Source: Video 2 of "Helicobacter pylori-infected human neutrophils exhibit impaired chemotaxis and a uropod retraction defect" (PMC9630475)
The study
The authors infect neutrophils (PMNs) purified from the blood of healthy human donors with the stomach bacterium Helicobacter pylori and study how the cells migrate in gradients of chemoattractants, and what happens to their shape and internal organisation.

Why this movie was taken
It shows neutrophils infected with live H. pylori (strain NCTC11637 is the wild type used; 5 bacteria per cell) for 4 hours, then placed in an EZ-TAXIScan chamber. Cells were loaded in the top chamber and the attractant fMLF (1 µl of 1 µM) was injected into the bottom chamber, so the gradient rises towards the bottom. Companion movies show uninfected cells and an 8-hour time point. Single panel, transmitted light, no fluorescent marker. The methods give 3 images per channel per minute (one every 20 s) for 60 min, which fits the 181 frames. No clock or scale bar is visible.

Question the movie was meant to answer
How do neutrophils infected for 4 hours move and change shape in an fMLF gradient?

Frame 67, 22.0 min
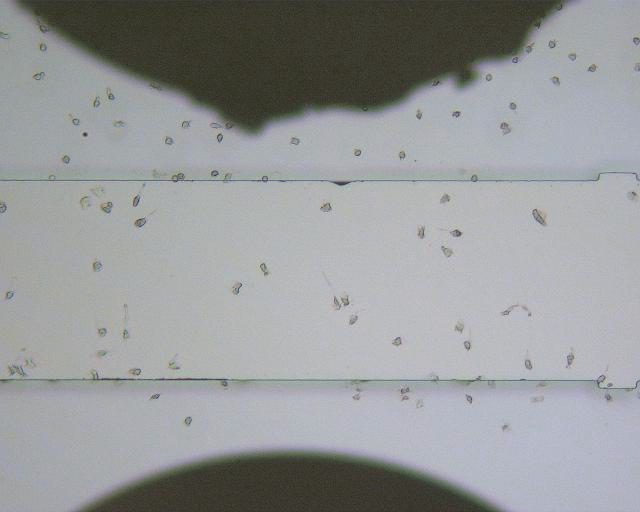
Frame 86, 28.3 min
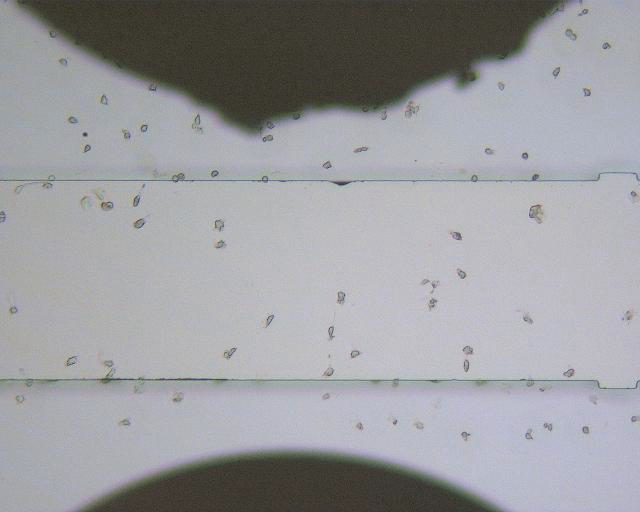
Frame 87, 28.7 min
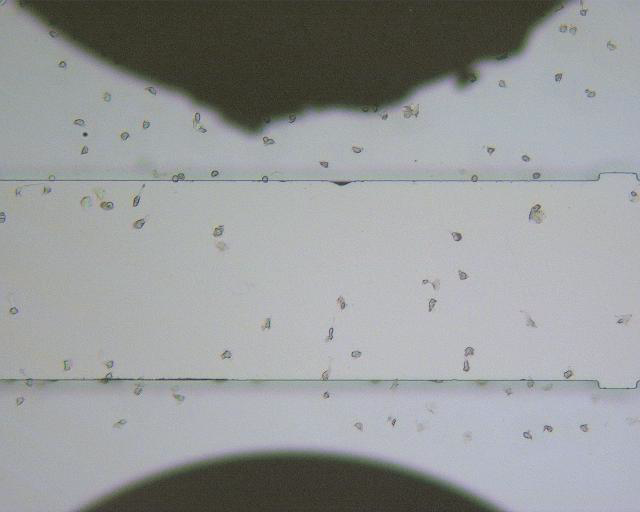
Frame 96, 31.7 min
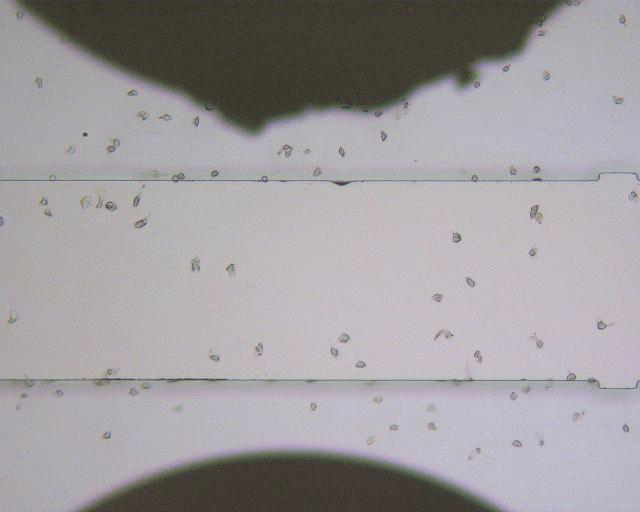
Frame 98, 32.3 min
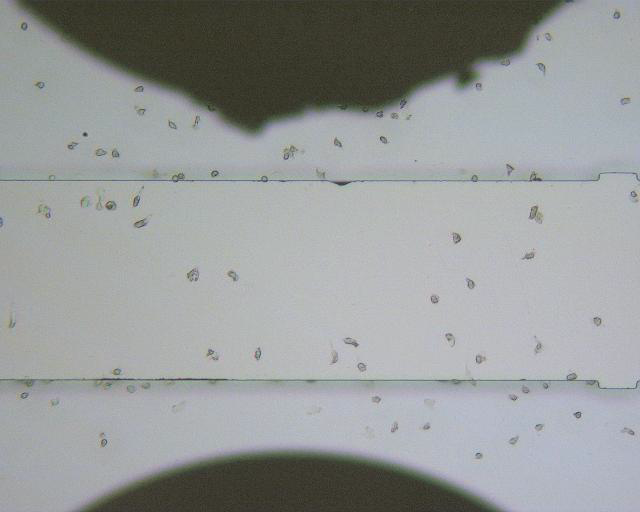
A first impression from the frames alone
A migrating cell stalls at one depth for about 26 min, stays active for a while, then rounds up; it may be the former partner of the permanently arrested dark cell. Seen: linking positions between sheets, a cell leaves the old clump area at about 22-24 min, slows, and from about 34 min stays within a few micrometres of one depth to 60 min. It drifts slowly sideways, is two-lobed at 37.7 min, pointed at 39.3 min, and smooth and round from about 54.7 min. Others pass it. The notes treat these as separate short stalls. Inference: this is acquired, stepwise arrest (forward progress lost first, shape activity later), not failure from the outset. If it came from the clump, both clump members ended arrested, which would suggest contact, local surface or shared bacterial load as the cause. Linking through the crowded 39-43 min period is probable, not certain.

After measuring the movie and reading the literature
A crawling neutrophil stops mid-channel, then rounds up
One infected neutrophil really does stop halfway along the attractant channel for 26 minutes and become round, but it was slow before it touched another cell, and one uninfected neutrophil in a control movie also stops and becomes compact, so this single case does not show that contact or infection is the cause.

One infected neutrophil out of one followed stops half way across the EZ-TAXIScan gap and later rounds up. The first reader suggested it was the former partner of an arrested dark cell, and that contact, surface or shared bacterial load might be the cause. Cause cannot be tested here: there is no viability marker, no visible bacteria and no replicate.

What is seen is solid. Montages follow the cell from the clump to the last frame, including the crowded period, and an automatic linker gives one track from frame 51 to 181. Inside the clump the outlines merge, so membership there rests on eye. Contact lasts from about 10.3 to 17 min, earlier than first described. The cell then walks down-channel at 3-5 um/min until 34 min. From then to 60 min its net speed is 0.04 um/min and its depth varies by 3.5 pixels, with sideways drift until about 45 min. Its outline quietens from about 51-55 min and ends round, aspect 1.09. Drift is far too small to matter. The shape index is weak, because the fixed dark cell scores as active.

Contact is a poor fit. Before it, the cell moved at 1.5 um/min against a median of 11.7. Afterwards it reached 5.4 um/min and moved at about the current median, stopping some 16 min after separation. Both members of this one pair did end arrested.

Infection is not needed for such an arrest, but may affect how often it happens. In Video 3, uninfected at 8 h, one cell creeps in, stops at almost the same depth at about 38 min and stays fixed and compact. Its earlier path was sampled less closely, so earlier contact is not excluded. Counts of long mid-gap dwells are mixed: 3 of 79 tracks in infected 4 h, none clear of 104 in uninfected 4 h, 1 acquired of 93 in uninfected 8 h, 0 of 63 in infected 8 h. The matched 4 h pair favours an infection effect and the 8 h pair opposes it; single movies cannot decide.

The best explanation, inferred at about 60%, is sporadic loss of motility in an individual cell.

The paper averages speeds of motile cells and scores stalling only in tapered channels, in small similar numbers with and without infection. A final stop after migration toward fMLF has been measured in human neutrophils (PMC5789854). What remains new is the time course of one cell. Replicate counts of contacted and uncontacted cells with a death dye would settle the rest.

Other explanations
1. Contact with the dark cell (about 8%). For: 2 of 2 clump members end arrested. Against: partner slow before contact; it moved again at 5.4 um/min after separation and stopped about 16 min later. One pair cannot test this.
2. Infection-dependent arrest: bacterial load or the paper's uropod retraction defect (about 20%). For: qualifying dwells 3 of 79 tracks in infected 4 h against 0 clear of 104 in uninfected 4 h; this is the matched comparison and goes against my reading. The dark cell trails a tail. Against: 0 of 63 tracks in infected 8 h, where the paper's defect is stronger; 1 acquired arrest in 93 tracks in uninfected 8 h; the stalled cell is compact without a long tail. Tracks are fragments, not cells, with one movie per condition.
3. Local surface trap or weakening gradient (about 12%). For: median speed of remaining cells falls from 11.7 to 3.8 um/min, which may also be fast cells leaving. Against: other cells pass nearby while it is stopped, and it drifts 16 px sideways at constant depth, unlike one fixed sticky point.
4. Identity switch after f53 or stage drift: excluded.

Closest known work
Nearest opened: PMC5789854 (passages). Same: human neutrophils moving toward fMLF, with distance 'before coming to a final stop' measured (1073 +/- 340 um). Differs: confined mazes, no infection, no rounding in the passages read. PMC9630475 (source, opened): 'stall' is a scored class in tapered channels in control and infected cells; differs in lacking timing, rounding and contact history in the open gap. PMC6422936 (opened by word search, no match for arrest or stall). PMC5507070 (listing only, a check, not opened): temporal gradients limit neutrophil accumulation, relevant to the gradient rival. Left as new: only the time course of one cell, progress lost about 20 min before shape activity.

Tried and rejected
Identity switch in the crowded period: rejected by montage. Stage drift: rejected. Simple nearest-neighbour back-tracking jumped to neighbours before about f137 and was replaced by waypoint-guided tracking, checked by an independent linker. Waypoints were read by eye, so a check is not independent of the montage. The slow cell in Video 4 (dwell f130-174) stays irregular and was not counted. A round cell present from frame 1 in Video 3 is not acquired arrest. Dwell counts depend on thresholds and can miss faint cells. A contacted-versus-uncontacted count was not done.

